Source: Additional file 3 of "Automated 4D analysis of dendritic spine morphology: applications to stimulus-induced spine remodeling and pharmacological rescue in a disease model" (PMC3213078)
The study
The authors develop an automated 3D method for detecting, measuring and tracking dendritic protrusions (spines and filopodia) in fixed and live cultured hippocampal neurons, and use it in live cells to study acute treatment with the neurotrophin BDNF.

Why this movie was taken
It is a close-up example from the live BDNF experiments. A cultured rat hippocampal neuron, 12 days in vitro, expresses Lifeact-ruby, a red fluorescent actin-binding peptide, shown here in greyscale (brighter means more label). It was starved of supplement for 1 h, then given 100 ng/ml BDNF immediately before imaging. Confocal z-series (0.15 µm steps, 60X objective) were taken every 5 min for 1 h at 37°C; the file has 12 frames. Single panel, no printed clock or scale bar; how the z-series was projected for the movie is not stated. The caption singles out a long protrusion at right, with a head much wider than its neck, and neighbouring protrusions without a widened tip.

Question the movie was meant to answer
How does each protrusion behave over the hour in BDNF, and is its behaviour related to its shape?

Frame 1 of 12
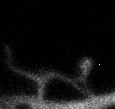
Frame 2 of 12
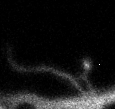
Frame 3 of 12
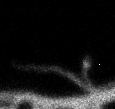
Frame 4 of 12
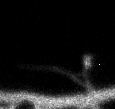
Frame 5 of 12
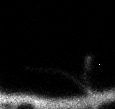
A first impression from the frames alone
Headless processes bend or meet at about the same place across the hour, as if held partway along their length by an unlabelled partner. Seen: in frame 9 the second filopodium bends sharply. In frames 10-12 this elbow stays within roughly a head's width, while the root shifts along the shaft and the distal part curls, vanishes and returns. The elbow lies within about a head's width of the frame 1 meeting point of stalk and long process. The shortened older filopodium also ends near it from frame 6 on. Inference: a fixed elbow with both ends moving suggests a mid-length attachment, perhaps to an unlabelled axon, glial process or substrate site. The filopodium would then pivot on a contact instead of being anchored only at its root. Established: dendritic filopodia commonly contact axons. The contact itself is not visible here, and chance overlap in projection is possible.

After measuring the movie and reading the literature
Filopodium's middle stays put while ends move
In one thin dendritic protrusion, over four frames (15 minutes), the middle stayed within about 0.2 micrometres while its tip curled, shrank and regrew and its foot on the dendrite changed, but other protrusions were also fairly still for stretches, and nothing in the movie shows what, if anything, held it.

The tests that would decide this finding cannot be run on the movie: there is no depth information, no label for a partner or adhesion, and too few frames for a chance test. The comparison with other protrusions could be run and was only partly favourable.

What is seen is one filopodium, of three long ones measured, over four of twelve frames. In frames 9-12 its middle keeps its position to 0.6-1.9 pixels after drift correction, about 0.06-0.2 um on an inferred pixel size, while its outer part stands up, curls over, shortens and regrows, and its main leg at the dendrite differs by up to 15 pixels. Residual drift is 0-2 pixels. This part of the first reader's observation is real.

Several measurements go against the wider reading. The large change at the foot is mostly one step, between frames 9 and 10; the bases in frames 10-12 nearly overlap. Frame 10 shows three legs and frame 12 a broad base, so the foot may be forked instead of sliding. What is held is a stretch, not a point. The older filopodium is also still to a few pixels in frames 2-5, and the filopodium in Additional file 2, which moves 13-15 pixels over frames 1-5, has a fairly still outer part in frames 3-5 while its base moves. Stillness is therefore not peculiar to this elbow.

A site shared across the hour is not supported. After registration the frame 1 meeting point is about 10 pixels from the elbow, 1-1.4 head widths; the older filopodium's tip stops 10-18 pixels away; frames 6-7 have nothing there. The process of frames 2-5 does pass near the later elbow once registered, but without a sharp bend.

The simplest explanation is a filopodium supported or adhered along its middle above a forked or re-attaching base (about 50%). A specific axonal or glial contact remains possible (about 15%) and is untested. 

The passages read of the source paper report only that the headless neighbours are dynamic. Figures 2 and 3 plot size, number and class; Figure 4a,b shows kinked and forked protrusions without comment. The nearest paper opened, PMC3788765, describes filopodia-filopodia contacts in the same cell type; anchoring, lateral fusion and buckling are also known. What is left as new is one example of a still middle with both ends changing, its cause unknown.

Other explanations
1) Forked base: several short legs feed one stable stalk and change in brightness. For: three legs in f10, broad base in f12, node in f1, forks by eye in Fig. 4a,b. Against: f9 has one leg and no ridge under the elbow. About 50%; compatible with a held middle.
2) Chance stillness of a stiff bundle: For: one process, four frames; others are still for similar times. Against: both ends changed much more. About 35%.
3) Projection or movement during the z-series: For: figure projections are average-intensity, movie projection not stated. Against: the middle stays one sharp ridge. About 20% for the extra legs, 5-10% for the fixed middle.
4) Shared emergence site explains the frame 1 coincidence: raw root x=40 in f1, 39 in f8; registration puts f1 3 px further right. About 60% for that part.
5) Twist or buckling of the actin core (PMC8960877): makes elbows, would not by itself keep one in place. About 15%.

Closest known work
Nearest opened: PMC3788765, cultured rat hippocampal dendritic filopodia form transient filopodia-filopodia contacts, most lasting at least 1 h, marked by ZO-1 and beta-catenin. Same: cell type and contacts between neighbouring filopodia, like the frame 1 node and perhaps the f10 legs. Differs: live imaging at 3-7 DIV, and the passages read do not describe a still middle with both ends changing. That pattern, in one process for 15 min and without an identified partner, is all that is left as new.
PMC3049770 (opened): dendritic filopodia contact axons and stabilise; passages read do not treat mid-length holds.
PMC2910478 (opened): filopodia can be anchored by focal complexes; others move laterally and fuse; B16 melanoma cells.
PMC8960877 (opened): filopodia bend, buckle and coil through twist of the actin core; mostly non-neuronal cells.
PMC6345628 (opened): filopodia stabilise by tip adhesions, with paxillin clusters in the shaft; U2OS cells.
PMC3197663 (opened): boutons contacting several spines; no such pivot in passages read.
PMC4167701 (search listing only): filopodia shaft adhesions in fibroblasts.

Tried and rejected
My first draft said the S2 filopodium moves as a whole and so is a clean negative; the fuller measurement shows a partly still outer part in f3-5, so that statement is withdrawn. It also treated the foot as moving back and forth; a check shows one large step (f9 to f10) and a partial, multi-leg return in f12. Minimal-path curvature gave an unstable elbow and was replaced by ridge centres. A check failed on array shape and the registration in a check on an argument; redone in checks. Drift as the cause: rejected for f9-12 (0-2 px). Registration of f1-5 is less certain (r=0.83-0.96) because the headed spine itself moves. Hour-long site: not supported. Older tip ending at the elbow: rejected on distance. A fixed bright square is an overlay and was masked. The neck-row peaks and the f1-4 and f8 old-tip values in a check are unreliable and unused.

